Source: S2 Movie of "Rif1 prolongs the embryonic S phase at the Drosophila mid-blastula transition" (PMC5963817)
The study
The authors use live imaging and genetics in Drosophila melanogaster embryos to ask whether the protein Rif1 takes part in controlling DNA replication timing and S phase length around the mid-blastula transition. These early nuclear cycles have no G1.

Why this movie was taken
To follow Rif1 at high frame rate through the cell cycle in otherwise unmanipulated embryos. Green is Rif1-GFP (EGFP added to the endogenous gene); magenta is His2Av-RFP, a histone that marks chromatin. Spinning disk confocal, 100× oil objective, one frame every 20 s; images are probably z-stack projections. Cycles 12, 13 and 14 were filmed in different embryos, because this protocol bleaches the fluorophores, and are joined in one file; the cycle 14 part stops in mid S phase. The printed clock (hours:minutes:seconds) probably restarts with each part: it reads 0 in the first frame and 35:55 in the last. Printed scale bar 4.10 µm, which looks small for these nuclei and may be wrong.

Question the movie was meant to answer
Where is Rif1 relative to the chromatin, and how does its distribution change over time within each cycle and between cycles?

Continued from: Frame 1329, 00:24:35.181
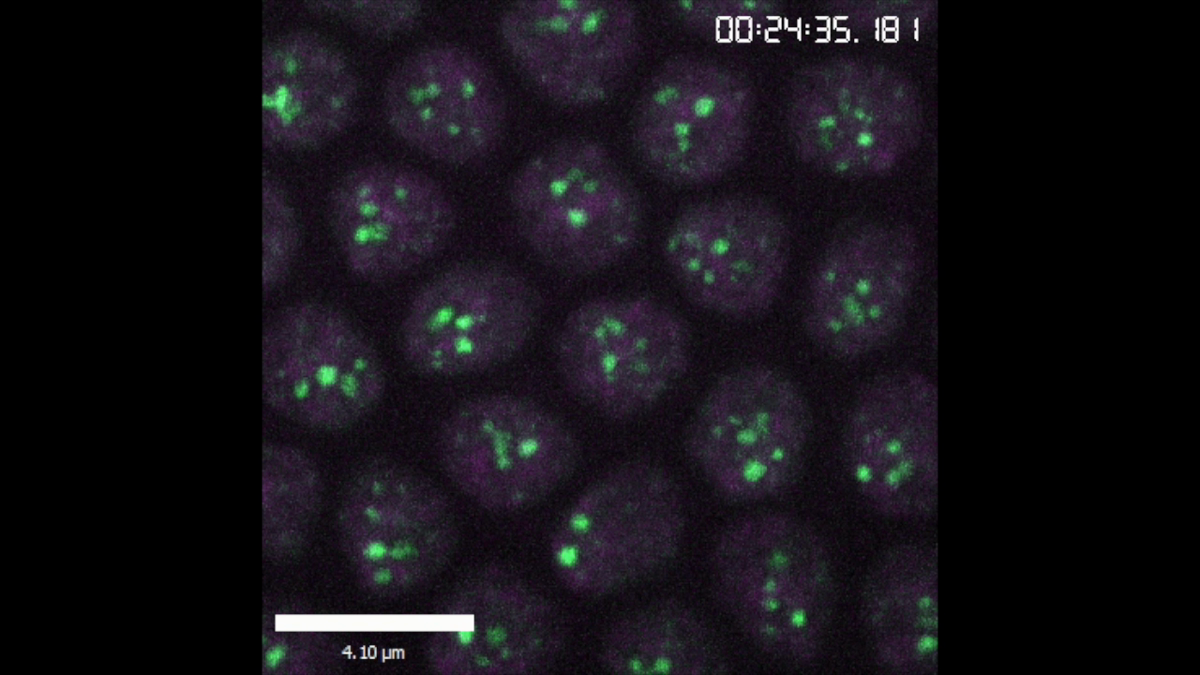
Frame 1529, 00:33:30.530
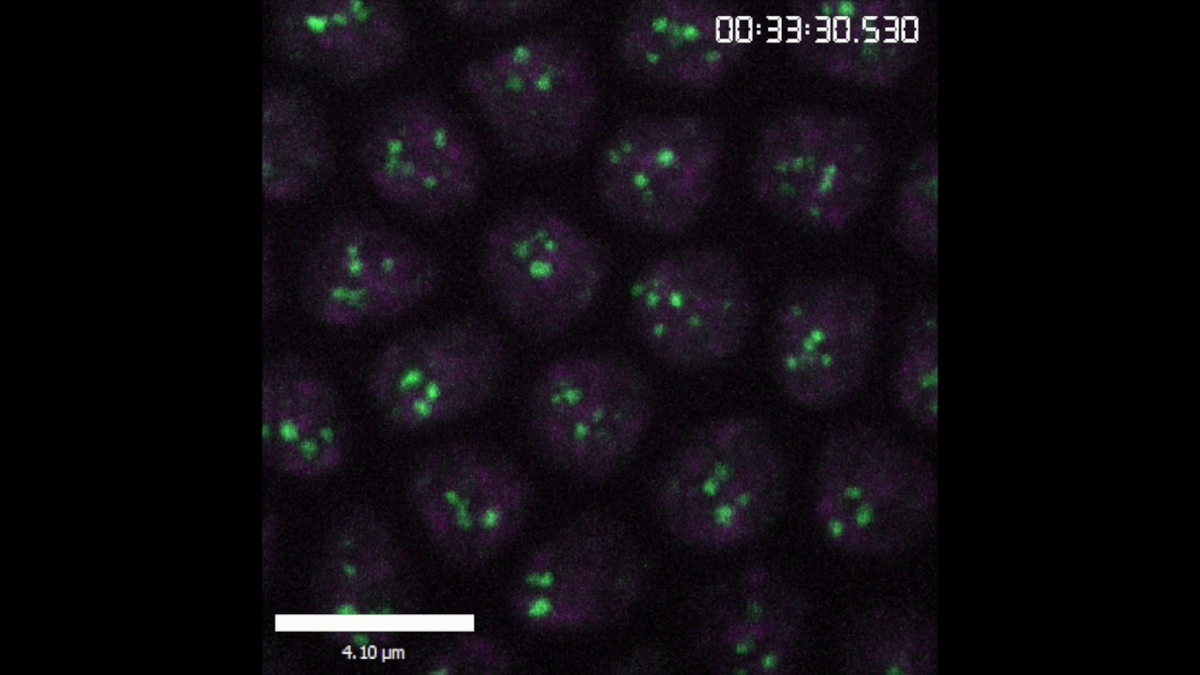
The cycle 14 nuclei settle into a slower phase, holding Rif1 on most of the remaining satellite-like domains more than 33 minutes after anaphase onset. Most nuclei keep a recognisable set of foci, losing on average about one weaker focus each, and the bar-like domain noted earlier stays marked for another nine minutes, though it thins and becomes more segmented. This supports tight, prolonged binding rather than a slow, uniform wash-out. Partial loss is clearest in a neighbouring nucleus, where between about 27:40 and 30:44 a bar falls from roughly half the brightness of the focus beside it to about a third; it is still visible at 31:47. Local release is likely, though a focus shift may contribute, since that whole nucleus later dims.

Retained domains also reshape. In the three-focus nucleus, the foci draw closer and one opens into an arc by 32:07, then looks compact again, so chromatin flexing or turning is likelier than release. General dimming of both markers fits bleaching. With no condensation, these nuclei remain in interphase, and their lasting Rif1 probably marks satellites still waiting to replicate.

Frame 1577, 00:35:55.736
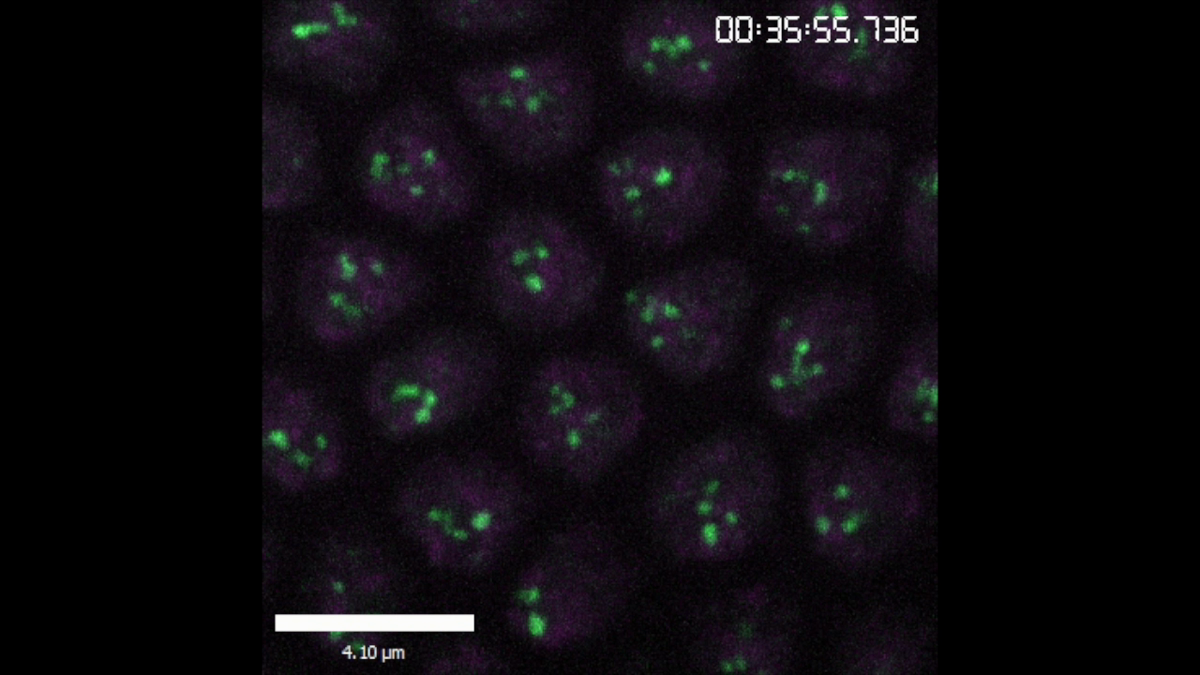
The cycle 14 nuclei still hold Rif1 on several satellite-like domains when the film ends, nearly 36 minutes after anaphase onset and more than two and a half times as long as in cycle 13. Final release is not seen, so this is a minimum. No chromosome condenses, consistent with a continuing S phase.

Most changes are in domain shape. The three-focus nucleus opens into an arc again and ends as a hook, with its Rif1 still strong, supporting flexible or turning chromatin rather than release. The central nucleus keeps its four main foci to the end; two of them touch and separate again, and only a dim patch beside the smallest fades. In the nucleus to its upper right, one focus weakens after 33:30 while a brighter one persists; local release is possible, but so is a tilt or focus change.

Across the three cycles, loading after anaphase stays similarly quick while retention lengthens. That fits Rif1 delaying satellite replication, but this film alone cannot show cause. In other work, a Rif1 lacking its kinase sites stays on satellites and blocks their replication (PMC9245680).

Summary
These syncytial nuclei repeatedly clear Rif1 from mitotic chromosomes, reload it after anaphase, then release it from chromatin, and they hold it longer each cycle. In cycle 12, Rif1 appears on the daughters at 2:00, is strong by 3:20 and gathers in foci, which disperse by about 6:20 while Rif1 stays nuclear. In cycle 13 it fills the daughters by 2:00, forms compact foci by 4:40 and loses them one by one by about 13:20; chromosomes condense by 20:20. In cycle 14, Rif1 appears on telophase chromatin at 1:10–1:30, is strong by 2:32 and sorts into foci by about 5:58. Many foci fade by about 20:00, but several bright ones remain at 35:55.

The foci are probably pericentromeric satellites. From other work, Rif1 brings PP1 there to oppose the kinases, low Cdk1 in cycle 14 lets it stay, and Cdc7 then triggers release (PMC9245680). The movie fits this model, but replication, PP1 and kinase activity are unmarked.

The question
The movie clearly answers where Rif1 is relative to chromatin. It is largely absent from mitotic chromosomes (first frame; cycle 13, 21:40), spreads broadly over new nuclei (cycle 14, 2:52), then concentrates in foci (5:58). The change between cycles is retention: about 6, 13–14 and more than 35 minutes after anaphase (35:55), a minimum for cycle 14 because final release was not filmed. In the companion S3 movie of another embryo, some foci last past an hour.

The answer is partial on which chromatin Rif1 marks and what it does. Poleward position in some sister pairs and overlap with dense His2Av suggest satellites, without proof here; the companion S6 movie shows Rif1 on one satellite, 1.686, in cycle 13. Each cycle is one embryo, and brightness and bleaching differ, so exact durations are less secure than their order.

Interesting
1. Foci in one nucleus lose Rif1 at different times (cycle 13, 8:00–13:20; cycle 14, 9:00–20:00). Release may be controlled locally, perhaps by satellite sequence. Fairly sure of the staggering, less of the cause. Test: label several satellites with TALE-lights in one embryo alongside Rif1 and PCNA, and ask whether each has its own fixed release time.

2. In cycle 13, Rif1 leaves its foci six to seven minutes before clear condensation, against four to five in cycle 12, yet stays nuclear. Release may permit late replication that must finish before mitosis. Confident of the order; the purpose is a guess here, though in S6 the 1.686 satellite decondenses after losing Rif1. Test: PCNA imaging with Cdk1 or Cdc7 inhibited, or with a Rif1 lacking its phosphorylation sites.

3. At 35:55, foci sit toward the same side of many neighbouring nuclei, displaced on average by nearly a fifth of the nuclear radius. The bias is mostly present from about 13 minutes but not in the first ten, so it may reflect nuclei tilting as they elongate, with centromeres held under the embryo surface (Rabl arrangement). Only moderately sure, as few nuclei were measured and projection or focal depth could contribute. Test: three-dimensional imaging with a centromere marker.

